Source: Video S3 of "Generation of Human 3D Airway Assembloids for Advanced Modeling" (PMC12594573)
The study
The authors build a three-dimensional model of healthy human airway by mixing, 1:1:1, cells from airway organoids (grown from adult stem cells of donor lung biopsies), lung fibroblasts from the same tissue, and a human endothelial line (HUVEC/TERT2 carrying GFP). The cells aggregate in low-attachment U-bottom wells without added matrix or scaffold. The authors then test viability, structure and epithelial function.

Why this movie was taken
It is one of two movies of assembloids (Videos S2 and S3; Video S1 shows airway organoids), made as part of the functional checks on the living model. It is a single-panel, greyscale transmitted-light view with no fluorescent channel shown; no drug treatment is mentioned for it. The printed scale bar is 90 µm. There are 107 frames; the frame interval, total duration and the age of the culture are not stated for this movie, and no clock is printed.

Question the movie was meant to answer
Is there any visible motion in the living assembloid, at its edge or in the surrounding medium, and if so what kind and where?

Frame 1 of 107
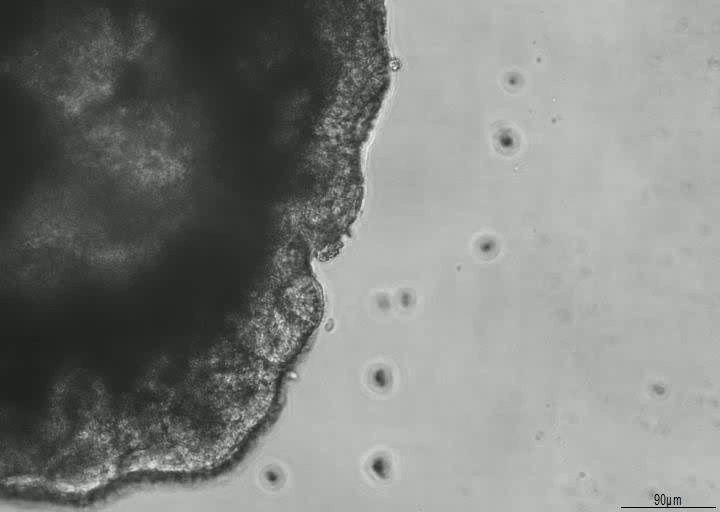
The assembloid is a self-assembled piece of human airway in which airway epithelial cells, lung fibroblasts and GFP-carrying endothelial cells have compacted together without a scaffold. In native airway, basal cells renew the epithelium, secretory cells make mucus, and multiciliated cells beat apical cilia, each about 6–7 µm long and driven by dynein, at roughly 10 times a second to move that mucus. Fibroblasts supply matrix and signals from beneath. The movie asks whether anything like this runs here: beating cilia facing outward would shimmer at the edge and drive nearby particles along it.

At this moment the tissue is compact and cohesive. Its core is too thick to transmit much light, while the thinner rim resolves into granular, cell-dense lobes under a smooth, continuous boundary. In one rounded lobe beside a cleft, fine radial striations suggest tall cells arranged side by side, probably epithelium, though without a marker the three cell types cannot be told apart. A dark, soft fringe follows the lower margin; it could be cilia or mucus, but a curved edge out of focus would look similar. A few small bodies sit against the surface, and rounded ones, probably shed or unincorporated cells, lie in the medium as potential flow tracers. One frame cannot show motion.

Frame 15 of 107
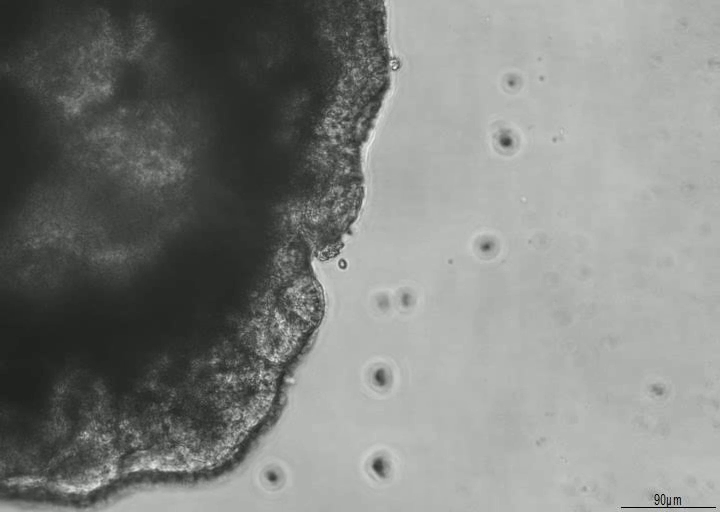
The assembloid is probably driving local flow with cilia beating on its outer surface. One small body beside the rim is free: it tumbles about 60 µm along the striated lobe toward the cleft, fastest beside the lobe, then slows and veers slightly outward near the cleft. Farther into the medium, several fine particles travel the opposite way, while one between them edges slowly toward the tissue. These opposing paths fit a recirculating current set up at the margin better than uniform drift or Brownian motion, although convection is not excluded.

Two bodies held on the surface also move. A bright one on the lower margin points outward, folds back along the tissue and points outward again about eight frames later, as if tethered, perhaps by mucus. Another, on the far lobe, trembles along the surface by up to about 1.7 µm from frame to frame while the tissue beside it does not, which would fit jostling by cilia. The large rounded cells hardly move, probably because they have settled on the well floor, where flow is weak. The tissue creeps only about 1 µm, so contraction or crawling is not carrying the tracer. Individual cilia are not resolved.

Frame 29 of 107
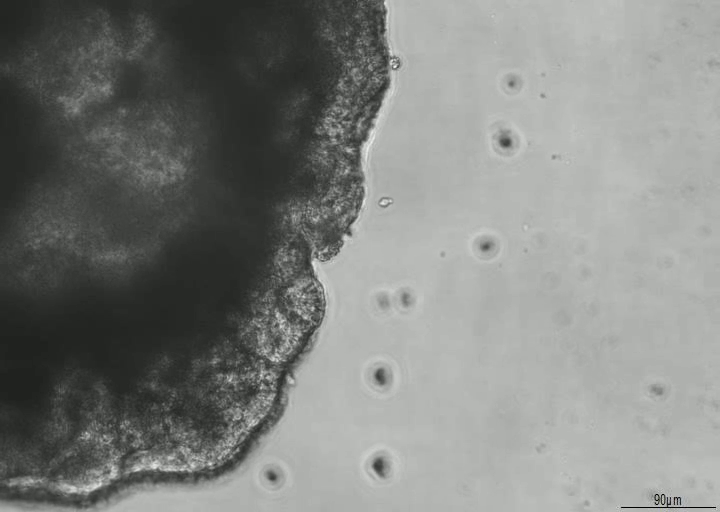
The flow at the assembloid's surface continues past the cleft, and probably more than one patch of epithelium drives it. The tumbling body crosses the mouth of the cleft slowly and speeds up as it rounds the projecting lip, within about 10 µm of the tissue. It then slows steadily as it drifts out to roughly 20 µm, covering about 70 µm in all. Speed that rises near the surface and falls away from it is what cilia pushing fluid at the boundary would produce. The second acceleration suggests ciliated cells on the far lobe too, although streamlines crowding around the lip could add to it.

Farther out, fine particles still travel the opposite way, by up to about 27 µm, while the one in between keeps edging toward the tissue, which strengthens the case for recirculation. A loose ciliated cell could swim, but that would not explain these other particles. The bright body on the lower margin swings out and back about twice more but stays attached, so the forcing there is rhythmic. The tissue again creeps by only about 1 µm.

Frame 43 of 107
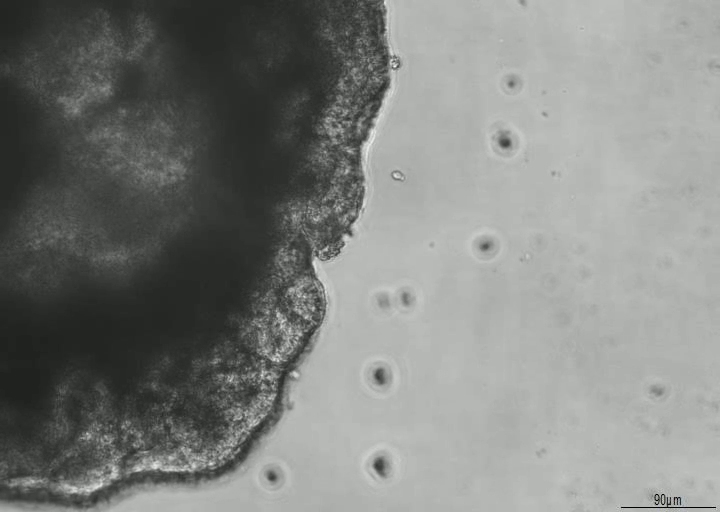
The assembloid's surface current weakens along the far lobe and outward into the medium. The tumbling body moves about 28 µm, less than half its previous distance, slowing steadily as it drifts from roughly 20 to 30 µm off the tissue. At this scale fluid drag stops anything almost instantly, so the body is not coasting: its slowing should follow the local flow, which probably fades with distance from the cilia. Sparser ciliated cells on this stretch could also contribute.

The particle in between moves about 14 µm, toward the tissue and now also in the tumbling body's direction, while fine particles farther out still travel the opposite way by about 17–27 µm. That is how fluid should turn back toward the margin in a recirculating loop, although convection could still add to it.

The bright body on the lower margin keeps swinging about its attachment. Beside it, a small dark body emerges outward from the dark fringe from about frame 34, either shed from the surface or carried out from behind the curved edge. The tissue creeps by about 1 µm, and beating cilia are still inferred.

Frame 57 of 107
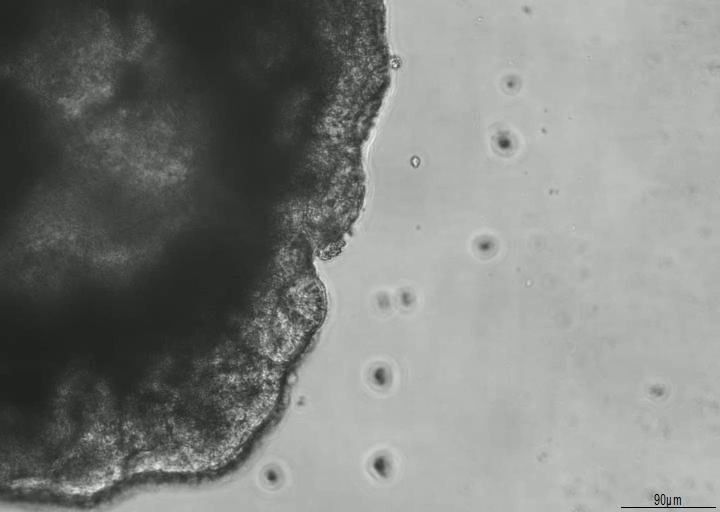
The assembloid's surface current appears to turn away from the tissue here, adding the outward leg of the recirculating loop. The tumbling body travels only about 21 µm, and its path bends from roughly parallel to the far lobe to mainly outward, leaving it about 45 µm from the margin. It keeps turning as it goes, probably rotated by shear.

The in-between particle speeds up, covering about 21 µm toward the tissue and along it in the surface direction, as if entering faster fluid near the boundary. Farther out, fine particles still return the opposite way by about 16–24 µm. Together these paths fit a vortex fed by cilia at the surface, with convection still possible.

On the lower margin, the small dark body moves about 10 µm outward, leaving a clear gap, so it was at most loosely held. Its bright neighbour repeatedly swings out and back but stays attached.

The tissue itself now shifts perceptibly, about twice as fast as before: the lower margin moves roughly 2 µm toward the striated lobe's side, the striated lobe advances 1.2 µm and the far lobe slips 0.6 µm along the surface current, while the core on the opposite side moves the other way. That pattern is a slow turn of the whole assembloid, far too small to carry the tracers.

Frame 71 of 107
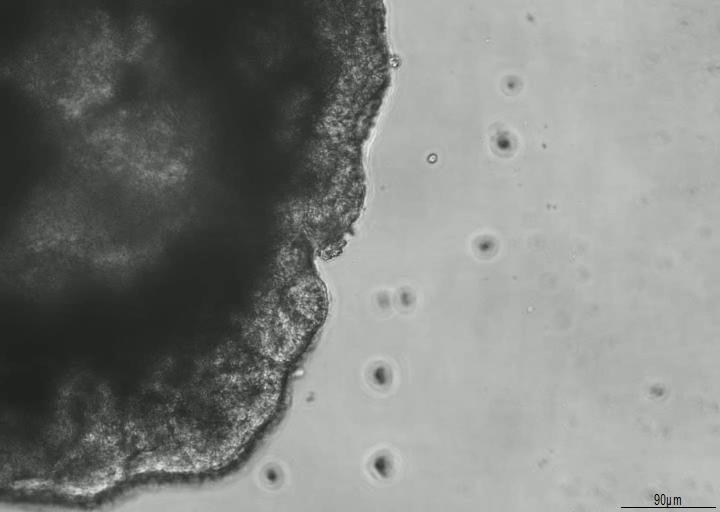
The assembloid is still driving fluid along its far lobe, and a second, independent tracer now enters that fast layer. The in-between particle covers about 50 µm, more than twice its previous distance, passing along the lobe and toward it until it is roughly 17 µm away. Meanwhile the tumbling body slows further, moving about 16 µm, mainly outward, to about 60 µm off. Its slowing therefore reflects leaving the fast layer, rather than cilia stopping. Passive flow past a stationary tissue should slow near the surface, so this acceleration favours cilia as the source, although convection could add to it and the cilia are still not resolved.

Fine particles farther out keep returning the opposite way by about 7–25 µm, maintaining the recirculation. At the lower margin, the dark body drifts another 10 µm outward, while its bright neighbour ends the interval pointing outward, one phase of its repeated swing, and stays attached. The body held on the far lobe still trembles along the surface by about 2 µm, so something keeps pushing there too. The assembloid goes on turning slowly, its lower margin moving a further 2 µm and its far lobe 0.7 µm in the direction of the surface current.

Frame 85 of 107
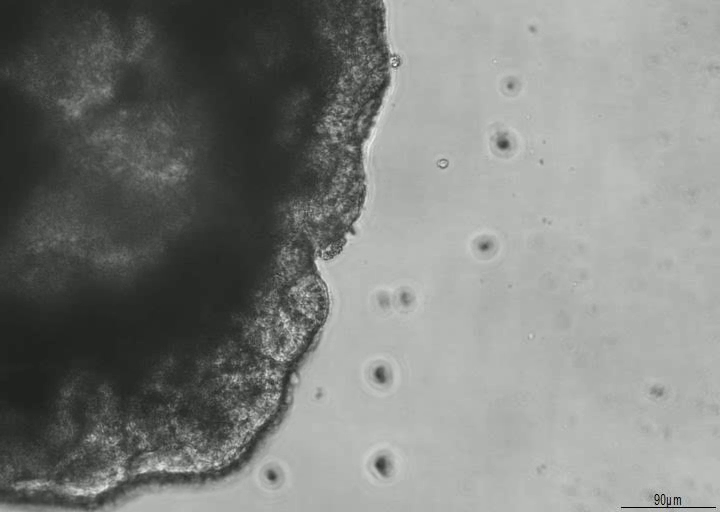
The assembloid's surface current is fastest right at the tissue and now connects to its return flow. The in-between particle closes to within about 5 µm of the far lobe and races along it, covering 13 and then 15 µm in successive frames (71–73), the fastest motion so far. It is then lost against the bright edge. A fine particle leaves the margin some 50 µm farther along at about frame 82 and drifts outward, probably the same one. Fluid dragged past a passive wall would be slowest there, so this strongly favours a driver on the surface itself, most likely cilia, though depth cannot be judged.

The tumbling body drifts about 12 µm, still mainly outward to roughly 70 µm off the far lobe, but its along-surface motion has reversed and it edges back toward the cleft's side. Fine particles farther out go that way too, by about 6–25 µm. One body has thus joined both arms of the loop, which supports a true vortex and weakens the idea of a self-propelled ciliated cell.

On the lower margin, the dark body drifts about 8 µm farther outward. Its bright neighbour lies along the surface, turns end-on, points outward and folds back, as if rotating about its attachment. The slow turn of the assembloid continues, about 1.5 µm at the lower margin.

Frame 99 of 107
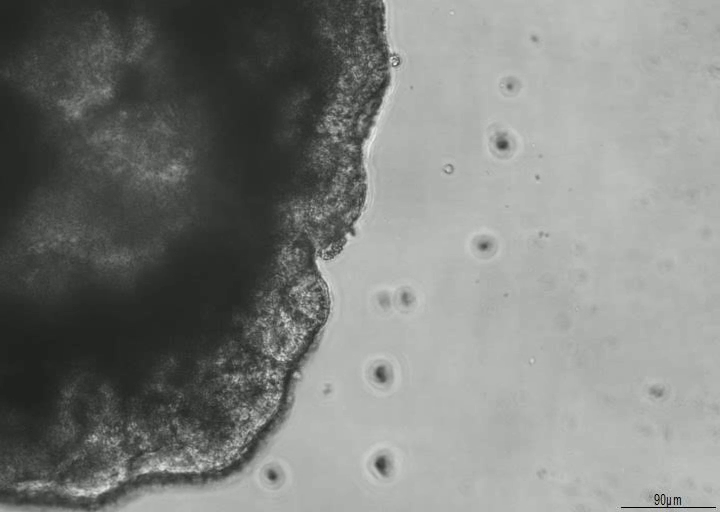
The assembloid keeps stirring its medium, and the tumbling body now sits in the slow turning region between the surface current and its return flow. It moves only about 7 µm, outward and back toward the cleft's side, ending nearly 80 µm off the far lobe. Particles farther out still return by about 13–23 µm, close to their earlier speeds, so the body's slowing marks its place in the vortex rather than a failing driver. The fine particle that left the far lobe's margin moves on about 23 µm, along the surface direction and outward to roughly 20 µm off, repeating the tumbling body's earlier turn. Flow persisting this long needs a continuing energy source, most simply dynein-powered cilia, although steady convection would also last.

At the lower margin, the dark body moves about 9 µm, outward and slightly toward the cleft. That is slow compared with the early tracer beside the striated lobe, so ciliated cells may be patchily distributed, though the body's distance or depth could also explain it. Its bright neighbour keeps its regular swing, still attached, and the body held on the far lobe trembles by about 2.6 µm along the surface. The tissue's slow turn continues, about 1.5 µm at the lower margin, and no ciliary beat is resolved.

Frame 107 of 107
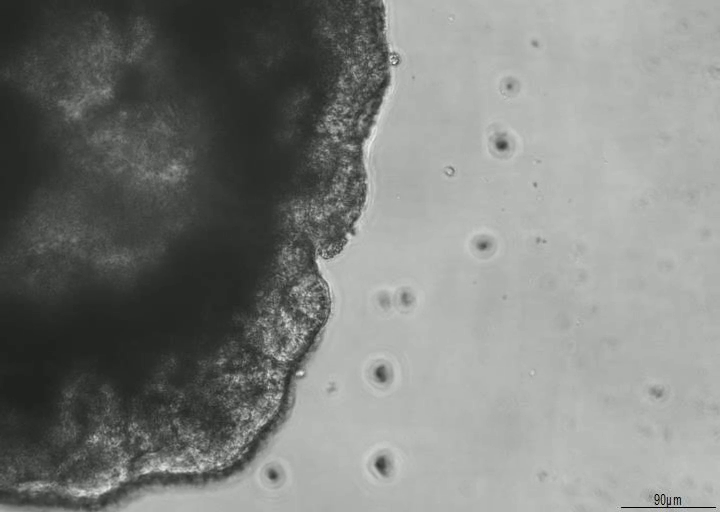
The assembloid keeps its medium circulating to the end, with both arms of the loop visible together. About 20 µm off the far lobe, a fine particle moves roughly 9–10 µm in the surface direction, while particles farther out return by about 2–11 µm over this shorter interval. Between them, the tumbling body shifts only about 3 µm, outward and back toward the cleft's side, as expected in the slow turning region.

On the lower margin, the dark body drifts about 4 µm outward. Its bright neighbour swings out, back and out again, still attached, keeping the cycle of about nine frames it has shown throughout. That regularity suggests a tethered body turned over and over by steady flow, perhaps on a mucus strand, but the tether is not visible. On the far lobe, the attached body still trembles along the surface, as beating cilia would make it.

The tissue advances about another 1 µm at its lower margin as its slow turn continues, so the visible motion is directed flow outside a cohesive, very slowly rotating tissue. Outward-facing multiciliated cells remain the likeliest driver. With no beat resolved, excluding convection would need high-speed imaging of the edge or stopping the cilia.

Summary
The assembloid probably stirs its medium with outward-facing multiciliated epithelium, whose dynein-powered cilia would move mucus in native airway. With no clock, timing is by frame number. In frames 1–29, a tumbling body passes quickly along the striated lobe, slows near the cleft, then speeds up around the projecting lip. By frame 57 it has slowed and turned outward. By frame 85 it has begun to reverse, and by frame 107 it lies about 80 µm from the tissue, almost stationary. A second particle approaches the far lobe and accelerates (frames 57–73), reaching about 15 µm per frame within some 5 µm of the surface. More distant particles travel the opposite way throughout, without marked slowing. Together these paths describe a persistent recirculating current.

The tissue stays cohesive but turns slowly as a whole, by roughly 1.5°. Its lower margin moves about 11 µm, the striated lobe advances 6–7 µm, the far lobe slips about 3 µm along the current and the opposite side of the core moves the other way. This is too slow to carry the tracers.

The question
Yes. There is directed flow along the surface from the striated lobe past the cleft, and opposing return flow farther out. Frames 1–29 show the surface current best, 57–73 the second tracer entering it, and 71–107 the first one turning toward the return flow. At the edge, a bright body on the lower margin swings about its attachment roughly every nine frames, a dark one drifts away, and a body held on the far lobe trembles along the surface by 1–2.6 µm while the tissue beside it stays steady. The settled cells creep only a few micrometres, in different directions that follow the loop, so stage drift is not the cause.

The movie answers clearly that motion exists, and what kind and where, but only partly what causes it. Speed that peaks at the surface and the local tremble favour cilia over convection, yet no beating is resolved.

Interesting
1. Surface flow keeps one direction across the cleft. Ciliated cells on both lobes may face outward and share planar polarity, although one strong patch could drive both stretches. I am moderately confident of the flow pattern, less of the polarity. Particle velocimetry, acetylated-tubulin and basal-body staining, and high-speed imaging with and without a dynein inhibitor would test this.

2. Two attached bodies move differently: one turns regularly, the other shakes irregularly, as a fast beat sampled too slowly would look. Mucus could tether the first, implying secretory cells at the surface; cell adhesion is an alternative. Confidence is low on the tether, moderate on local forcing. MUC5AC/MUC5B staining, a mucolytic and high-speed imaging would test both.

3. The whole assembloid rotates slightly, its rim moving in the surface current's direction. Thrust from this margin's cilia should turn it the other way, so cilia elsewhere, including the unseen underside, may dominate; settling or drag from a larger flow are alternatives. In healthy nasal airway spheroids, outward-facing cilia can spin the whole spheroid (PMC5364668). The study's airway-organoid movie (Video S1) likewise shows an organoid turning over in place, its appearance recurring about every 44 frames, whereas this much larger assembloid barely turns. I am confident of the rotation, unsure of its cause. Whole-assembloid tracking with fixed landmarks and cilia inhibition would separate these.

